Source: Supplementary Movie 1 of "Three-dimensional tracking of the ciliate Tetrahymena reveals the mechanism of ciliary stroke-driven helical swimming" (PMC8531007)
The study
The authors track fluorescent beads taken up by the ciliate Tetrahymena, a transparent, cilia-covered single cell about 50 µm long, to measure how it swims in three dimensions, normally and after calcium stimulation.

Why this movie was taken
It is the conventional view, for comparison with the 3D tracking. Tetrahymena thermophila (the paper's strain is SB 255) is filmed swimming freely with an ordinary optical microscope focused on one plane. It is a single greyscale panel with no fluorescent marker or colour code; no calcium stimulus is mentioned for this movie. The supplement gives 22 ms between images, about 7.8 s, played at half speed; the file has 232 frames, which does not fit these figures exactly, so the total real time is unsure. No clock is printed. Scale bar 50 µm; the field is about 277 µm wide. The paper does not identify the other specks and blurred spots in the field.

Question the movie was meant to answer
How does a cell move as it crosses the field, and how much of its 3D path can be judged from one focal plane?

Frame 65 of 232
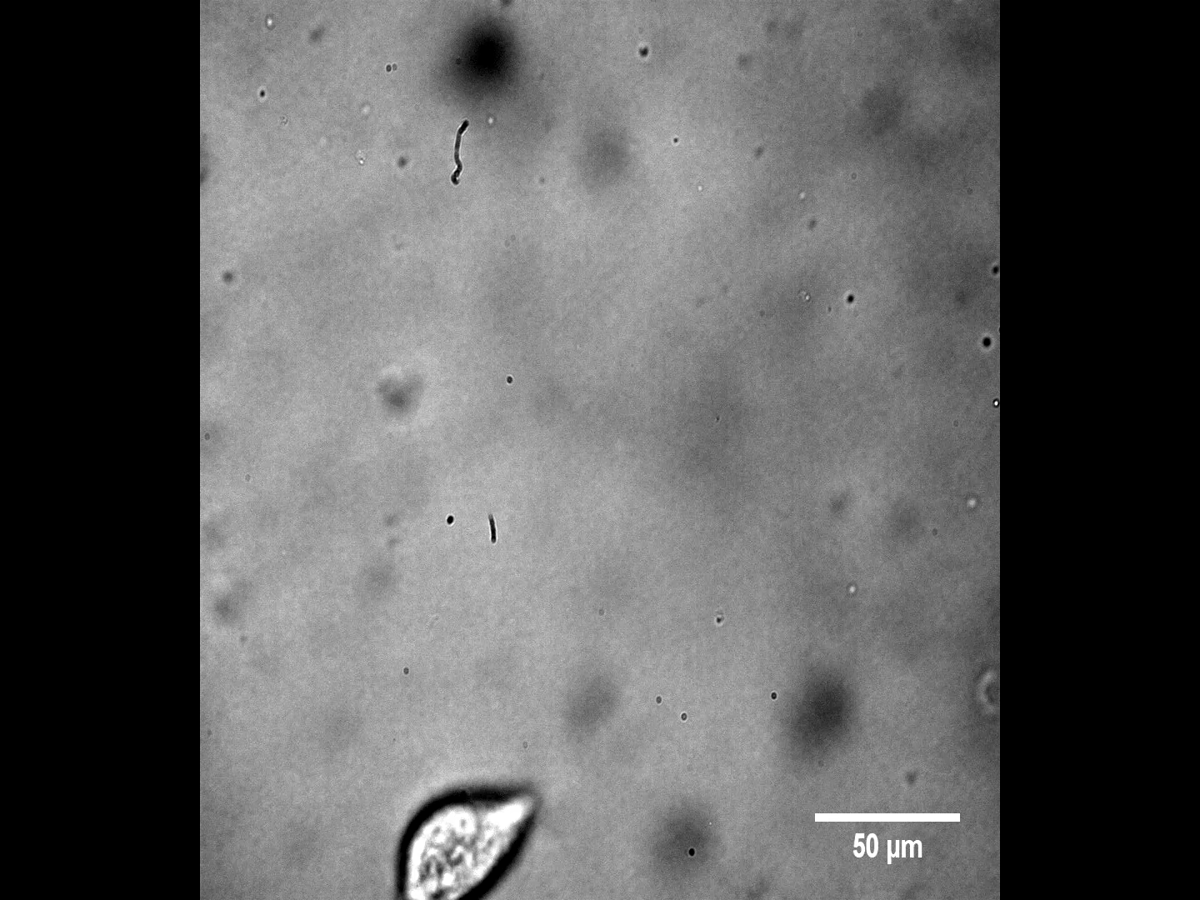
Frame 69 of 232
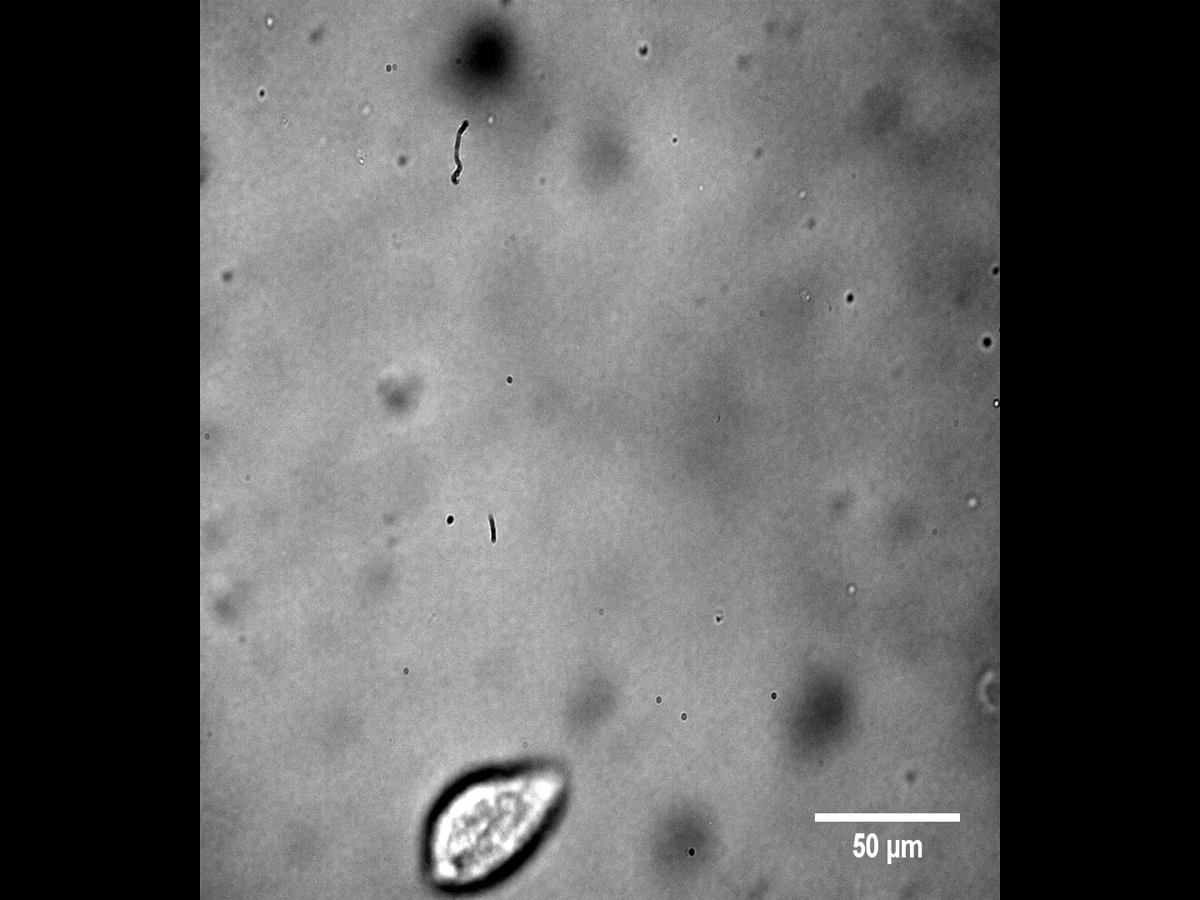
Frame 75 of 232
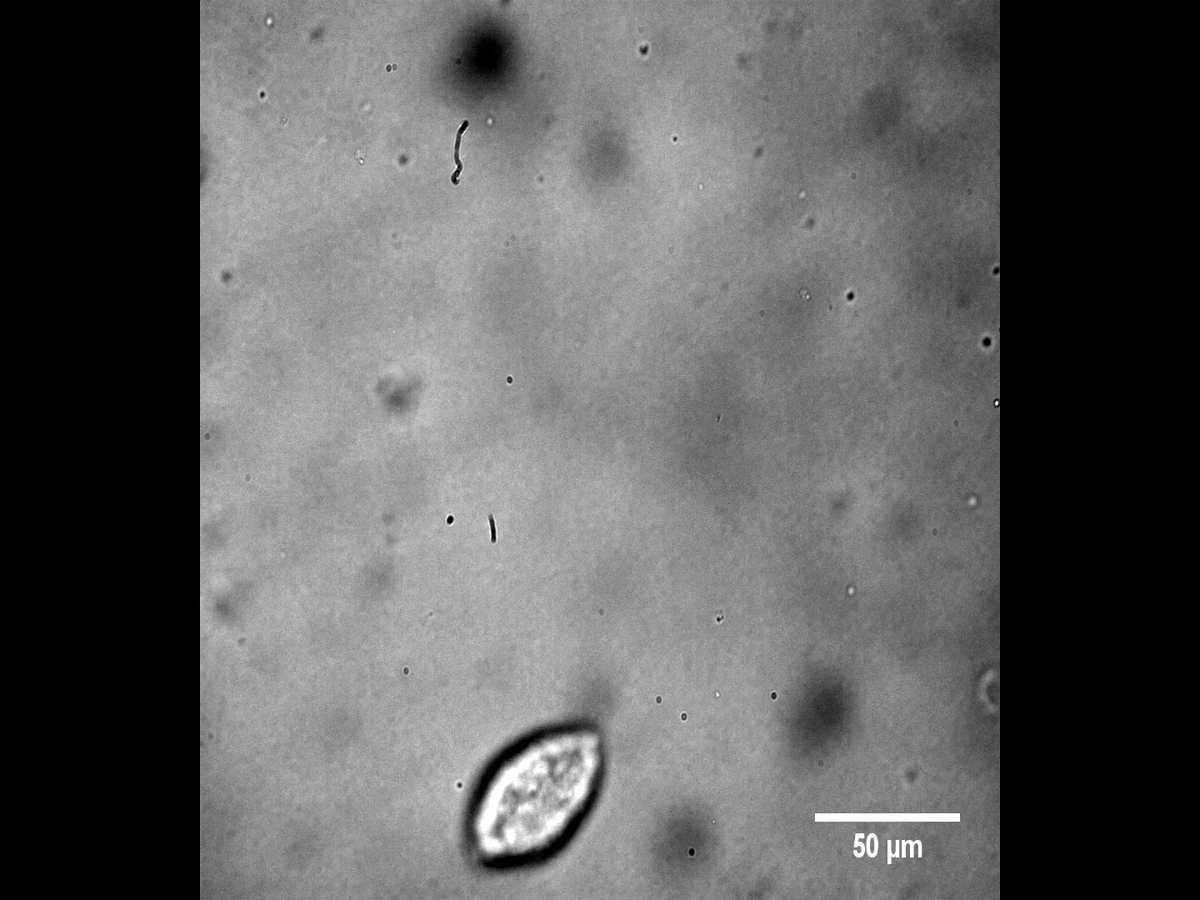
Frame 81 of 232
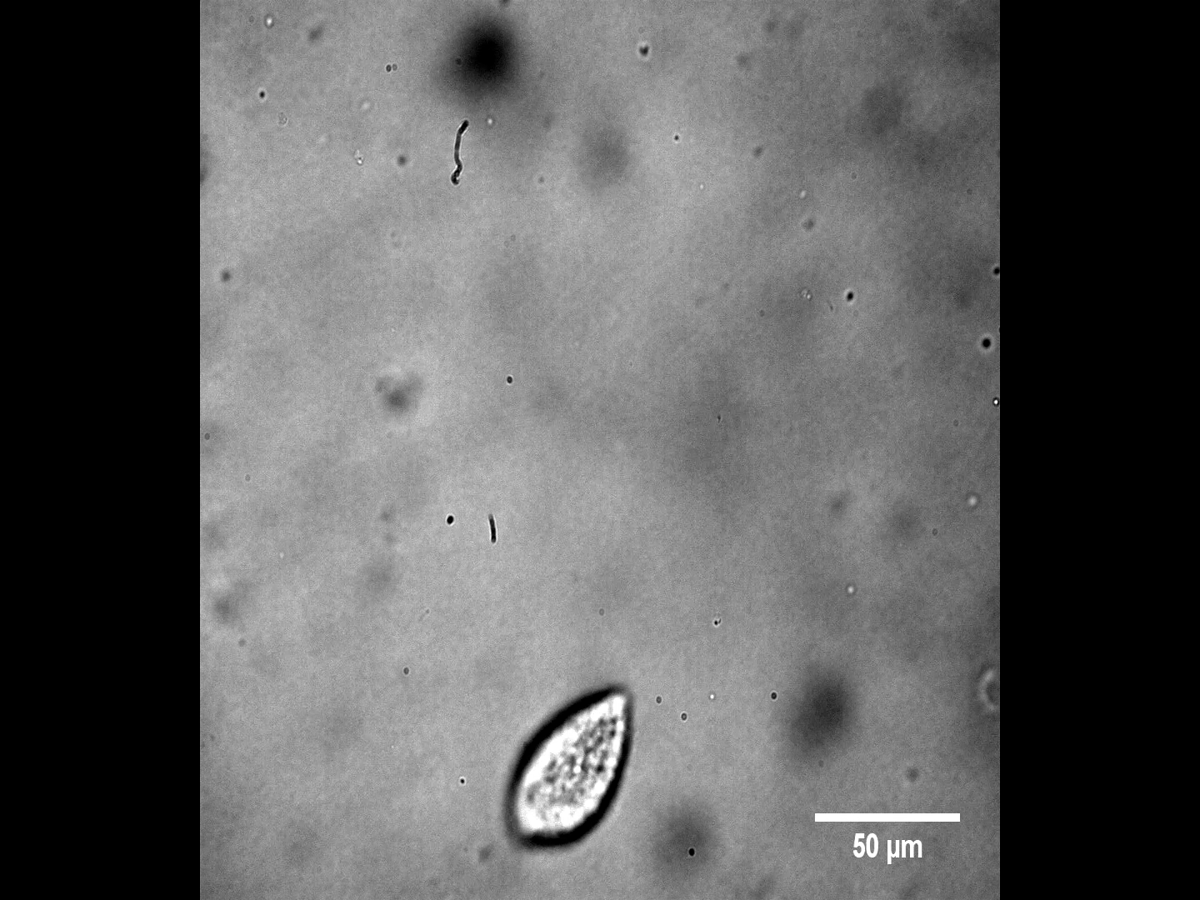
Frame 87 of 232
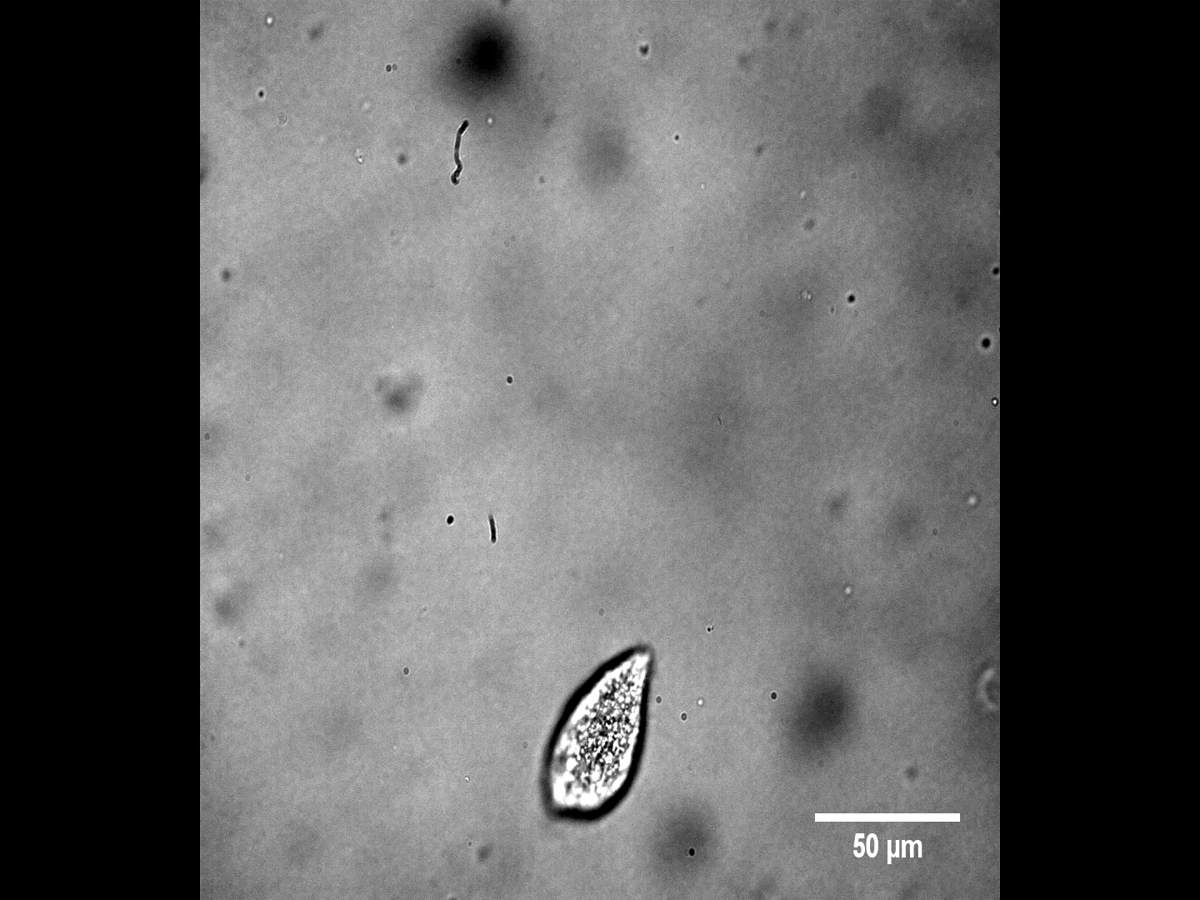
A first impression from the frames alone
Focus appears to swing once per wobble and in quadrature with the sideways weave, so the movie may already contain the helix's handedness up to one sign. Seen: the rim is thick and dark around frames 65-75, thin around 93-102, thick again around 109-119, thin by 126-129, replaced by a bright halo around 133-151, then nearly sharp by 161. The darkest phases are about 45 frames apart, and so are the thin-rim phase near 97 and the strongest halo near 139-146, on top of a net shift toward the halo side. These turning points fall close to the flattest path (about 118-122) and the steepest path (about 96 and 142). In a true helix, depth is extreme when sideways velocity is extreme. A planar weave would show no such depth swing. Front and rear also change in order (front halo first near 126-129, front halo lost first near 151, rear later), as if the body leads the path in depth too. Inference: the only unknown left for handedness may be which side of focus gives a halo.

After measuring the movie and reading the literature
Blur may reveal a swimming cell's depth
In one ordinary film of one swimming Tetrahymena, the cell's edge goes in and out of focus roughly in step with its sideways weave, which fits a corkscrew path, but about two turns on a strong drift do not prove it or fix which way the corkscrew turns.

What is missing comes first: no focus series, no known image parity, no second measurable Tetrahymena, and a granule test that proved inconclusive. The claims below concern one Tetrahymena over about two turns and one Paramecium over less than one.

The Tetrahymena weaves in a clean sinusoid: 48 frames per turn, pitch about 132 µm, close to the paper's 129 µm. The first reader's description holds. The rim is broad and dark at frame 73, thin at 100, slightly thicker at 114, a bright halo at 140, then fading. Four of four rim turning points fall within seven frames of the flattest or steepest path. Rim sign follows heading (r 0.70-0.90) more than sideways position (-0.20 to -0.38). But the middle dip is a tenth of the total span, a large drift underlies it, and random drifting curves do as well in 4-19% of trials. The phase is 111-133°, near but not at quadrature; the front leads the rear by 40-60°. The paper's bead tracks show depth and sideways motion about a quarter cycle apart in eight other cells, which makes a helical depth cycle the likeliest cause here.

If the focal plane sampled first one face and then the other of a rolling body, interior texture should reverse. It moves clearly left in 3 of 5 dark-rim windows, most strongly when most defocused (0.77 and 0.76), but is not clearly rightward in either halo window (0.43, interval 0.35-0.51; 0.53). So reversal is not shown, and a rolling lopsided body plus drift remains a live rival.

The claim that halo side is the only unknown needs amending. The Becke-line rule (established knowledge) says a bright interior with a dark rim lies farther from the objective. The unknown is then whether the display is mirrored. The paper draws its bead microscope's view as if from above. If Movie 1 shares that view, the helix reads right-handed, like 60 of 60 tracked cells; otherwise left-handed. Its optics are not described, so this is inference.

In Movie 3 the Paramecium rim has the opposite phase sign (-32 to -41°), in line with its reported left-handed helix. It is far from quadrature, and rim correlates better with lateral position (0.8) than with heading, so it is weak support.

The paper reports the helix but, in what I read, not the focus cue. The nearest opened work is calibrated defocus tracking of bacteria (PMC4659942). New here is only the application to these two movies. A focus series on the same optics, a chiral target and more cells would decide it.

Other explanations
1. Rolling of a lopsided body plus one-way or irregular depth drift, with no helical depth cycle (about 20%). For: small middle dip; left/right and front/rear rim differences; surrogate p up to 0.19; no clear texture reversal. Against: turning points match heading, the halo recedes after about 150, and tracked cells of this strain do move in z once per turn.
2. Rolling alone at constant depth (under 3%). Against: the whole rim inverts contrast.
3. Refocusing or display change (about 2%). Static marks keep constant sharpness, but they may be dirt in the optics, so this excludes display rescaling better than refocusing.
4. Planar or tilted planar weave (under 5%). A level weave gives no depth cycle; a tilted one puts depth in phase with lateral position, but r is -0.2 to -0.4 there. The 111-133° phase leaves room for some mixture.

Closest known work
Nearest: PMC4659942 (opened, passages): bacteria tracked in 3D from defocus patterns on a standard microscope; notes the depth-sign ambiguity unless symmetry is broken. Same principle, but calibrated, and no helix handedness in passages read.
PMC8531007 (source, opened): same strain, helix and pitch, from bead tracking.
PMC5308837 (opened, passages): trypanosome out-of-plane displacement inferred from one-plane videos by model fitting and compared with simulated defocus.
PMC7617974 (opened, passages): left-handed Chlamydomonas helices; no focus cue seen.
PMC12517402 (opened, passages): same group, ciliary stroke direction fits right-handed swimming.
PMC6023239 and PMC10729817 (abstracts only): sperm rolling from 3D or 4D imaging.
Left as new: applying an uncalibrated rim sign to these two published 'ambiguous' ciliate movies, one cell each.

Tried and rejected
Signed-integral rim and first width measure: failed at strong defocus or flipped on the inner fringe. Stacked velocities: ranking failed (NaN), not used.
Against my reading: surrogate p 0.035-0.19. Texture: 88-100 neutral (0.51) and 112-124 not clear, although the rim is dark; in overlapping windows near 98-102 the rear third leaned right (0.37-0.38) with a dark rim; halo windows 136-148 (interval reaches 0.51) and 148-160 (0.53; rear 0.59 leftward) do not show reversal. My earlier statement that the rear third clearly reversed is withdrawn. Short-lag cross-correlation gave left shifts to frame 87 and right shifts at 95-111 while the rim was dark; I set it aside because it may follow the outline.
Movie 3: correlation with heading -0.7 (p 0.31), or 0.14 after the occlusion (p 0.88); with lateral position 0.8, higher than with heading.

